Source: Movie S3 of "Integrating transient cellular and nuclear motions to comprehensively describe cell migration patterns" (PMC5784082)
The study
The authors film single cultured cells and their nuclei together, measure how far the centroid of each moves every minute, and ask whether the two motions taken together can describe the activities that make up cell migration.

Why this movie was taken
It is one of five example movies, each chosen to show one typical migration mode. The cells are NIH 3T3 mouse fibroblasts; no drug or knockdown is mentioned for this movie. It overlays two simultaneous recordings of the same cell: red fluorescent protein (RFP), which labels the cell, and Hoechst 33342, which labels the nucleus. The display colours are not stated; in the frames the cell appears magenta and the nucleus whitish. Single panel, widefield fluorescence, 20x objective, fibronectin-coated glass. Images were taken 1 min apart over 20 min; the file has far more frames (149) than that, so some may be interpolated (not stated). No clock or scale bar is visible in the first and last frames.

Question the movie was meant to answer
How do the cell outline and the nucleus each change in shape and position over time, and do they move together?

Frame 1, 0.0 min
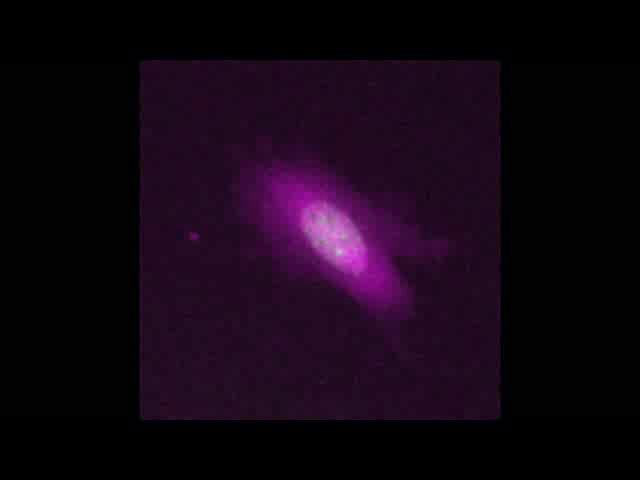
This NIH 3T3 fibroblast is polarised and spread along one axis, and its nucleus is stretched along that same axis. A fibroblast crawls by pushing out thin actin-driven lamellae, gripping fibronectin through integrins and pulling its rear in with actomyosin. The nucleus, its largest and stiffest organelle, is tied to actin and microtubules through LINC complexes, so cytoskeletal forces can drag, turn or squeeze it. Cell and nucleus need not move in step: the edge can advance first and the nucleus catch up later. The experiment tests this by tracking both centroids each minute.

RFP is brightest over the nucleus itself and drops at the nuclear rim, so the protein probably enters the nucleus, although the body is also likely to be thickest there. Outside the nucleus it stays bright along the cell's axis and fades into a broad, dim skirt at one end, which looks like a thin lamella, while the other end is narrower and brighter, like a tapering tail. A faint process also juts from the flank beside the nucleus, either a side protrusion or an old adhesion not yet withdrawn. Hoechst shows a smooth oval nucleus with bright spots, probably the chromocentres typical of mouse cells, and no condensed chromosomes, so the cell is in interphase. The broad end is my guess for the front, but one frame cannot show direction.

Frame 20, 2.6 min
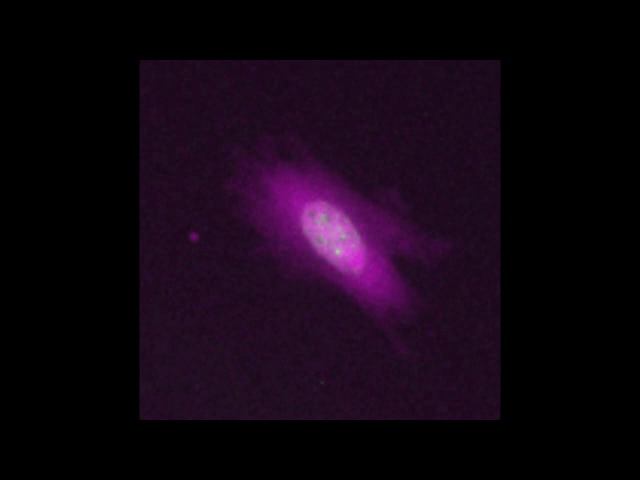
The fibroblast holds its shape and place over these first minutes, and the nucleus stays put with it. The nuclear oval keeps its position and tilt, and its internal spots keep their arrangement, so the nucleus has neither been dragged along nor visibly rotated. The forces on it are probably near balance, with fibronectin adhesions at both ends resisting actomyosin tension.

The broad end has a ragged, finger-like margin, and a thin thread trails from the narrow end, probably a retraction fibre still stuck to fibronectin. That supports the narrow end being the rear, but neither feature is clearly new, because the opening frame was too blurred by compression to show them. The side process also persists.

One refinement: besides the bright Hoechst spots, the nucleus contains several darker patches with less RFP, probably nucleoli. Some border or overlap Hoechst spots, as chromocentres often do around mouse nucleoli, yet the brightest Hoechst spot shows no matching loss of RFP. That fits other work in which small fluorescent proteins were excluded from nucleoli but not from dense chromatin (PMC2660426). RFP elsewhere in the nucleus probably reflects free protein entering through the pores, plus cytoplasm above and below.

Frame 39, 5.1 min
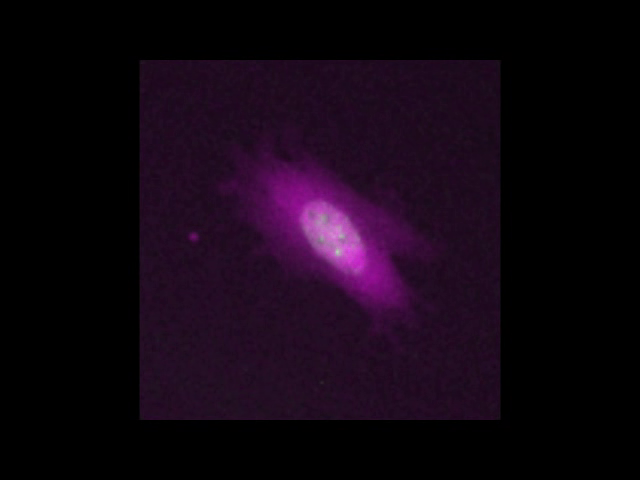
The fibroblast is now remodelling its edges while the nucleus stays put. At the broad end, the finger-like projections become more distinct and reach slightly further out, probably as actin polymerises in filopodia or ribs at the lamella's margin. This modestly supports that end as the front. The flank process draws back: its outer tip shortens and the small bump along it fades, consistent with adhesions releasing and actomyosin pulling the membrane in, although thinning could also dim its RFP.

The narrow end is less simple. Its long thread fades and shortens over about two minutes, while short, faint spikes appear beside it. These may be new retraction fibres left by a withdrawing margin or small protrusions, so a purely passive tail is not established.

The nucleus keeps its tilt and spot pattern, with no clear displacement. These peripheral forces are probably small, or balanced before reaching it: the outline can change without moving the nucleus.

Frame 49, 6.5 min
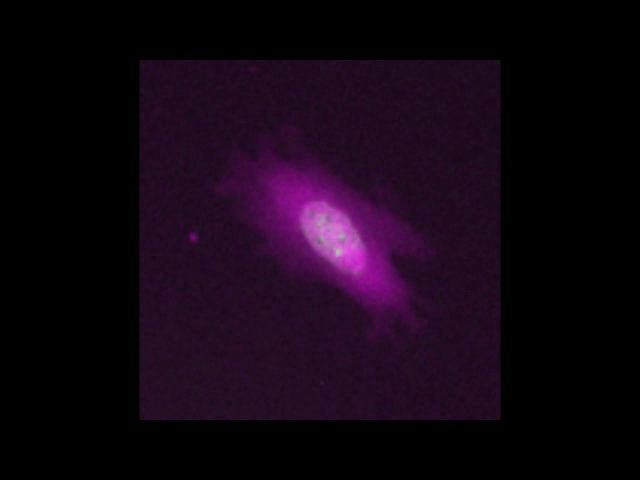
The fibroblast keeps working at its margin while the nucleus stays parked. At the broad end, the finger-like projections widen and faint RFP fills some of the gaps between them, especially toward the outer corner, while the overall reach changes little. This probably reflects branched actin pushing a thin membrane veil between stiffer bundles, so the lamella consolidates ground already probed, although cytoplasm flowing into existing thin membrane would look similar.

The narrow end gains two clearer, forked prongs, while the main body behind them shows no obvious withdrawal. That weakens the retraction-fibre reading of the spikes and favours small protrusions, so both ends may be exploring the fibronectin. The flank process shortens slightly more at its tip, continuing its slow retraction.

The nucleus keeps its outline, tilt and spot pattern. With activity at opposite ends, the pulls on it may largely cancel, though forces were not measured.

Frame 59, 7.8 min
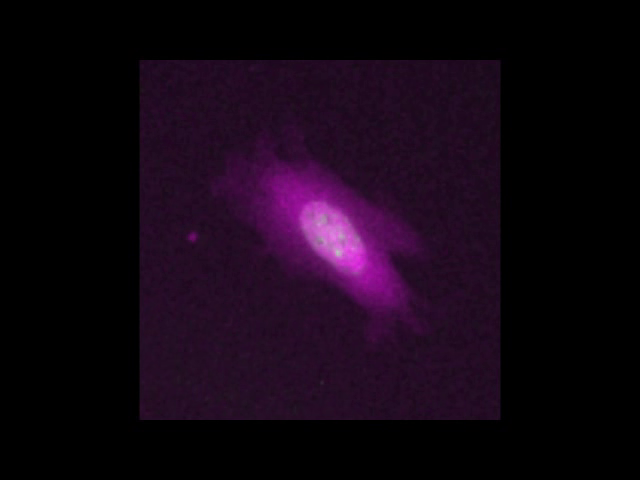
The fibroblast extends slightly at both ends while drawing in its side process, so its outline is being shifted away from the shrinking flank process and toward the outer corner of the broad end. Since 2.6 min the centroid of the outline has moved by a little under a tenth of a nuclear length in that direction, obliquely to the cell's long axis, while its area has barely changed. At the broad end, faint projections reach a little further out. RFP fills more of the gap near the outer corner, but a neighbouring gap stays open, so the thin lamella is probably advancing in patches, wherever actin assembly and new adhesions hold.

At the narrow end, one prong broadens and both lengthen modestly, while the body behind them stays in place. Retraction fibres would normally be left behind by a withdrawing margin, so this further favours active protrusion. The flank process shortens at its tip, probably through actomyosin contraction and adhesion release, perhaps returning membrane and actin for use elsewhere.

The nucleus keeps its position, tilt and spot pattern; one internal spot loses contrast, possibly from a small focus change. The outline centroid has thus begun to leave the nuclear one behind, and it does so through edge reshaping, not transport of the body. This modestly supports the broad end as the front.

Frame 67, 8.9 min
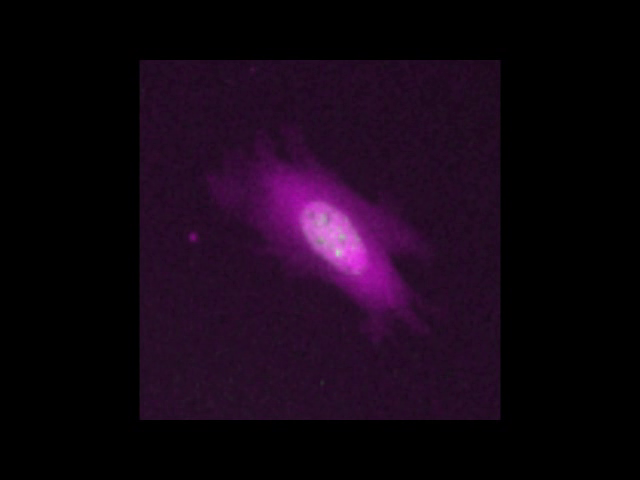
The fibroblast keeps reshaping its thin margin without carrying its nucleus along. At the broad end, the outer corner pushes a little further and becomes a more distinct, RFP-richer lobe, while the gap between the neighbouring fingers clears. The lamella is probably protruding locally where adhesions hold and thinning or pulling back between them, so the filling-in noted earlier was not lasting consolidation everywhere.

The flank process dims along its length, yet its faint tip now reaches slightly further out. This interrupts the steady retraction I described: cytoplasm may be draining from a process that is still attached, or a thin edge may be re-extending. At the narrow end, the prongs sharpen with little added length. Next to them, a short faint spike extends within about a minute into a separate thin thread, roughly half a nuclear length long. Nothing beside it withdraws as it lengthens, so it is more likely a filopodium pushed out by bundled actin than a fibre left behind by a retreating margin.

The nucleus shows no displacement or turn beyond frame-to-frame jitter, and its spot pattern persists. Some of the added crispness, including the spot that had lost contrast, may come from focus or compression.

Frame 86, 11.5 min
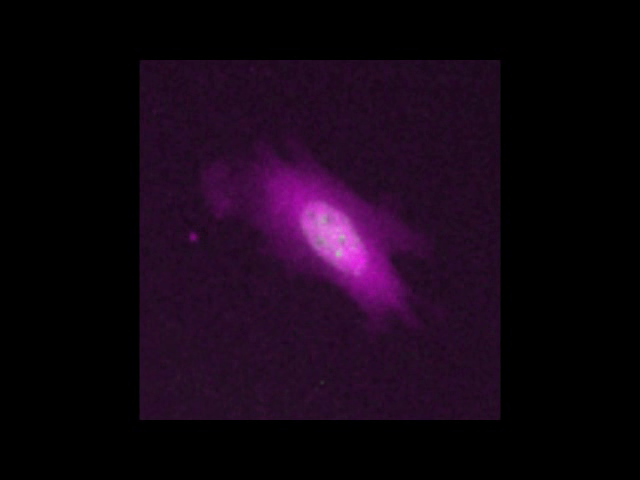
The fibroblast is concentrating its protrusion in one place. At the broad end, the outer-corner lobe spreads into a rounded fan and reaches slightly further out, while the neighbouring fingers shorten and fade. Branched actin is probably driving the fan, while the fingers lose adhesion or actin support and are drawn back. The fan's outer part is now brighter in RFP than the thin sheet behind it, which suggests a thicker margin, perhaps a ruffle or cytoplasm collecting there.

Both prongs at the narrow end shorten and dim, though the body behind them barely moves. They now look like transient probes rather than a competing front, which modestly favours the broad end as leading. The thread beside them outlasts this withdrawal, keeping about the same reach, so it is probably anchored to the fibronectin along its length or at its tip. The flank process persists as a diffuse sheet, with no clear net retraction.

The fan has carried the outline's centroid about a sixth of a nuclear length from where it was at 2.6 min, but the nucleus keeps its position, tilt and spot pattern. This redistribution at the edge has not been converted into nuclear transport. Adhesions and the cytoskeleton are probably still holding the nucleus near balance.

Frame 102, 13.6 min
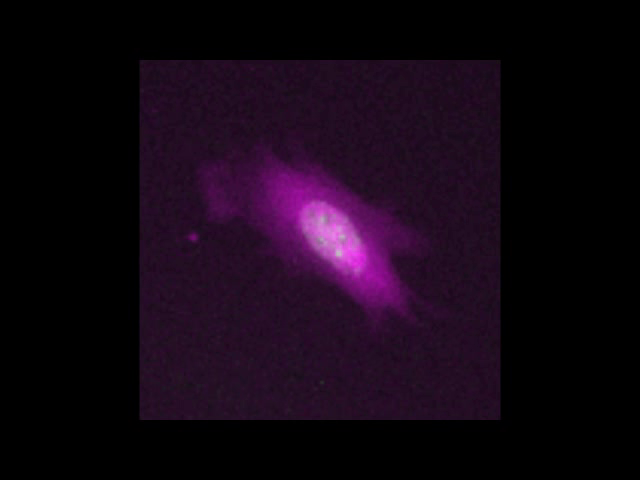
The fibroblast is building up the fan it made at the outer corner of its broad end rather than starting a new protrusion. The fan's margin creeps slightly outward, and faint RFP spreads along its inner side, joining it more continuously to the cell body. The neighbouring fingers stay weak and one fades further. Branched actin and new adhesions are probably stabilising this patch as cytoplasm enters the sheet behind it, though a small change in thickness or focus could also raise its RFP.

At the narrow end, both prongs shorten a little more and the margin between them draws in slightly. The thread beside them brightens, most clearly around 12.6 min, without getting much longer. A process that keeps its reach while the margin at its base withdraws would act as a retraction fibre from now on, even if it began as a filopodium. The flank process also dims and shortens slightly at its tip.

Modest advance in front and slight withdrawal behind support the broad end as leading. The nucleus still makes no real move: its brief sideways shift near 12.6 min is shared by a speck outside the cell in the Hoechst image, while the RFP image does not shift, so it comes from channel alignment. The nucleus therefore remains uncoupled from these small edge movements.

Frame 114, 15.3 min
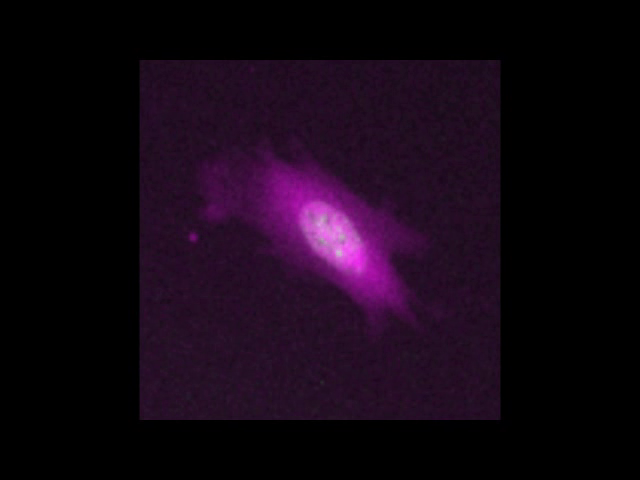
The fibroblast is reorganising its leading fan rather than gaining ground. The fan's lower corner moves outward and gathers into a small, RFP-brighter knob, while the rest of its outer margin barely advances. Local actin assembly, or a small ruffle where the membrane thickens, could produce this. The neighbouring fingers along the broad end keep about the same length and RFP, so they have not vanished; they persist as small processes beside a growing fan.

At the narrow end, both prongs re-extend slightly and sharpen. This undercuts the slight rear withdrawal I described at 13.6 min: that end is probably cycling between protrusion and retraction. The thread beside the prongs dims but can still be followed along most of its path, so it is losing cytoplasm or thickness rather than detaching. The flank process keeps about the same reach.

The nucleus keeps its position and spot pattern, and any turn is no more than a degree or two, close to what the images can resolve. With both ends still probing and probably anchored, the cell has no sustained rear release that would help its forward pull carry the nucleus, so edge and nuclear motion remain uncoupled here.

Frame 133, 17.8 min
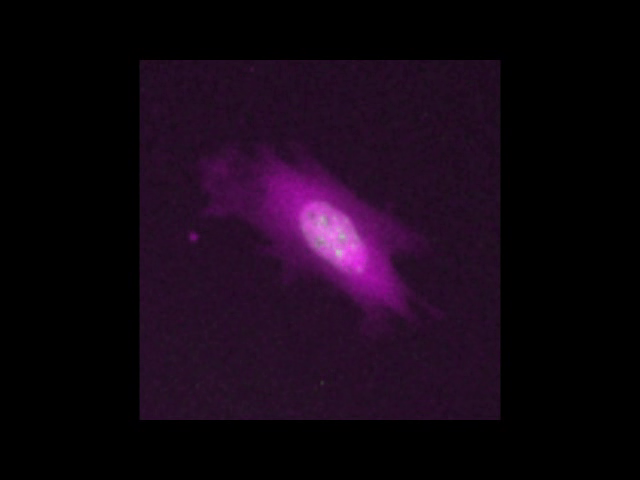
The fibroblast redistributes its protrusions again without advancing. In the leading fan, the RFP-bright knob at the lower corner disperses while the upper part becomes brighter, yet the outer edge gains almost no ground and the gap between the fan and the nearest finger stays open. A short-lived ruffle flattening or folding back would fit the knob better than lasting growth.

At the narrow end, the thread beside the prongs brightens again along the same path, while the main prong shortens and the other softens into a faint, broader sheet. Because the thread dimmed without disappearing, an attached process that thins and refills fits better than repeated growth of new filopodia. The flank process dims and draws in slightly. On the opposite flank, small spikes emerge and gain RFP steadily over the last two minutes, so the cell is opening a new probing site there, probably by local actin assembly.

The nucleus keeps its position and spot pattern. Its upper flank looks slightly more angular, but this is too small to separate from a focus or compression change, so nuclear deformation is not established.

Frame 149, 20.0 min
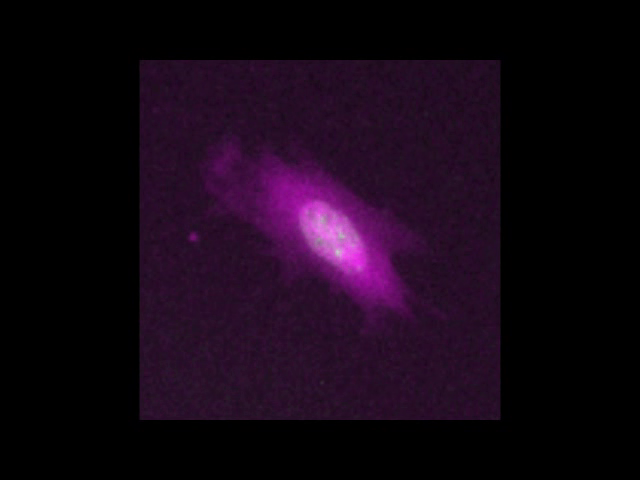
The fibroblast shifts its leading fan sideways rather than forward. The fan's lower corner, where the knob had formed, fades and draws back toward the body, while its upper lobe extends outward along the broad end and brightens strongly in RFP. A clear gap still separates that lobe from the nearest finger. Adhesions under the lower corner probably failed while actin assembly, or a thickening ruffle, took over above.

At the narrow end, the thread dims but keeps its reach, and the softer sheet thins a little. The flank process fades slightly, while the spikes on the opposite flank persist. Total RFP in the cell holds steady, so these are local changes in the margin and not bleaching.

The nucleus stays within about one pixel of where it was at 2.6 min relative to fixed specks, and its upper flank looks smooth again, arguing against lasting deformation. Its Hoechst outline is tilted 2–3 degrees from its early angle, but the nucleolar pattern in RFP does not clearly follow, so a slight turn is possible and not established. Over these 20 minutes, the outline's centroid moves about a fifth of a nuclear length toward the broad end, around an almost stationary nucleus. Remaining anchorage at both ends could explain this, but adhesions and forces were not seen, and the broad end is the probable front.

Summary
A fibroblast moves by pushing out actin-driven lamellae, gripping fibronectin through integrins, and pulling its body and rear forward with actomyosin. The nucleus follows only when force through the cytoskeleton becomes unbalanced. Over these 20 minutes, the cell mostly did the first step. The elongated cell began with a broad, thin end, a narrow end and a flank process (0.0 min). By 6.5 min finger-like projections marked the broad end and two prongs the narrow end. An outer lobe formed at the broad end at 8.9 min and spread into a fan by 11.5 min as neighbouring fingers shortened. The fan gathered a bright knob at its lower corner (15.3 min), then lost that corner while its upper lobe grew (20.0 min). The narrow end's prongs cycled, ending shorter, the flank process withdrew, mostly before 8 min, and small spikes emerged on the opposite flank (17.8 min). The nucleus stayed in place. Probably adhesions at both ends kept its forces balanced, but neither was measured.

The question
The cell outline and nucleus did not move together. The outline's centroid moved about a fifth of a nuclear length toward the outer corner of the broad end, mostly between 2.6 and 15.3 min, then stalled, while its area barely changed. The shift came from a fan growing at one corner as the flank process withdrew, so it is redistribution of the thin edge; the centroid weighted by RFP moved only about half as far. The nucleus stayed within about a fiftieth of its length, judged against fixed specks, and kept its oval shape and spot pattern. Its Hoechst outline may have turned by 2–3 degrees, which the RFP image does not confirm. The authors' supplement calls this mode "sampling". In their "protrusion" movie (S2), cell and nucleus each move about a fifth of a nuclear length, and in their "detachment" movie (S1) the nucleus moves more than its own length (neither corrected for stage drift). The movie therefore answers the question clearly for relative motion. It has no scale for absolute speed and shows no forces.

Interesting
1. Protrusion shifts from several fingers (6.5–8.9 min) to one fan (11.5–15.3 min). The lobes may compete for actin, membrane or Rac signalling. I am fairly sure of the sequence, but not of the cause, since the fingers shortened without disappearing. Local photoactivation of Rac, with an actin reporter, would show whether one lobe suppresses others.

2. The nuclear pole facing the narrow end is poor in Hoechst throughout, while RFP there is about as bright as over the rest of the nucleus. The asymmetry comes mainly from the DNA signal, so sparser chromatin at that pole fits better than extra cytoplasm above it, though a tilted or thinner pole is possible. Confocal sections with a nuclear-envelope marker would separate these.

3. A thread beside the narrow end grows out at about 8–9 min, long after the first thread faded, then dims and brightens along the same path to 20.0 min without vanishing. It may begin as a filopodium and stay attached, thinning and refilling as the margin behind it shifts. I am fairly confident that it persists, less so of its nature, because the signal is faint. Membrane, fascin and paxillin markers, imaged every few seconds by TIRF, could decide.

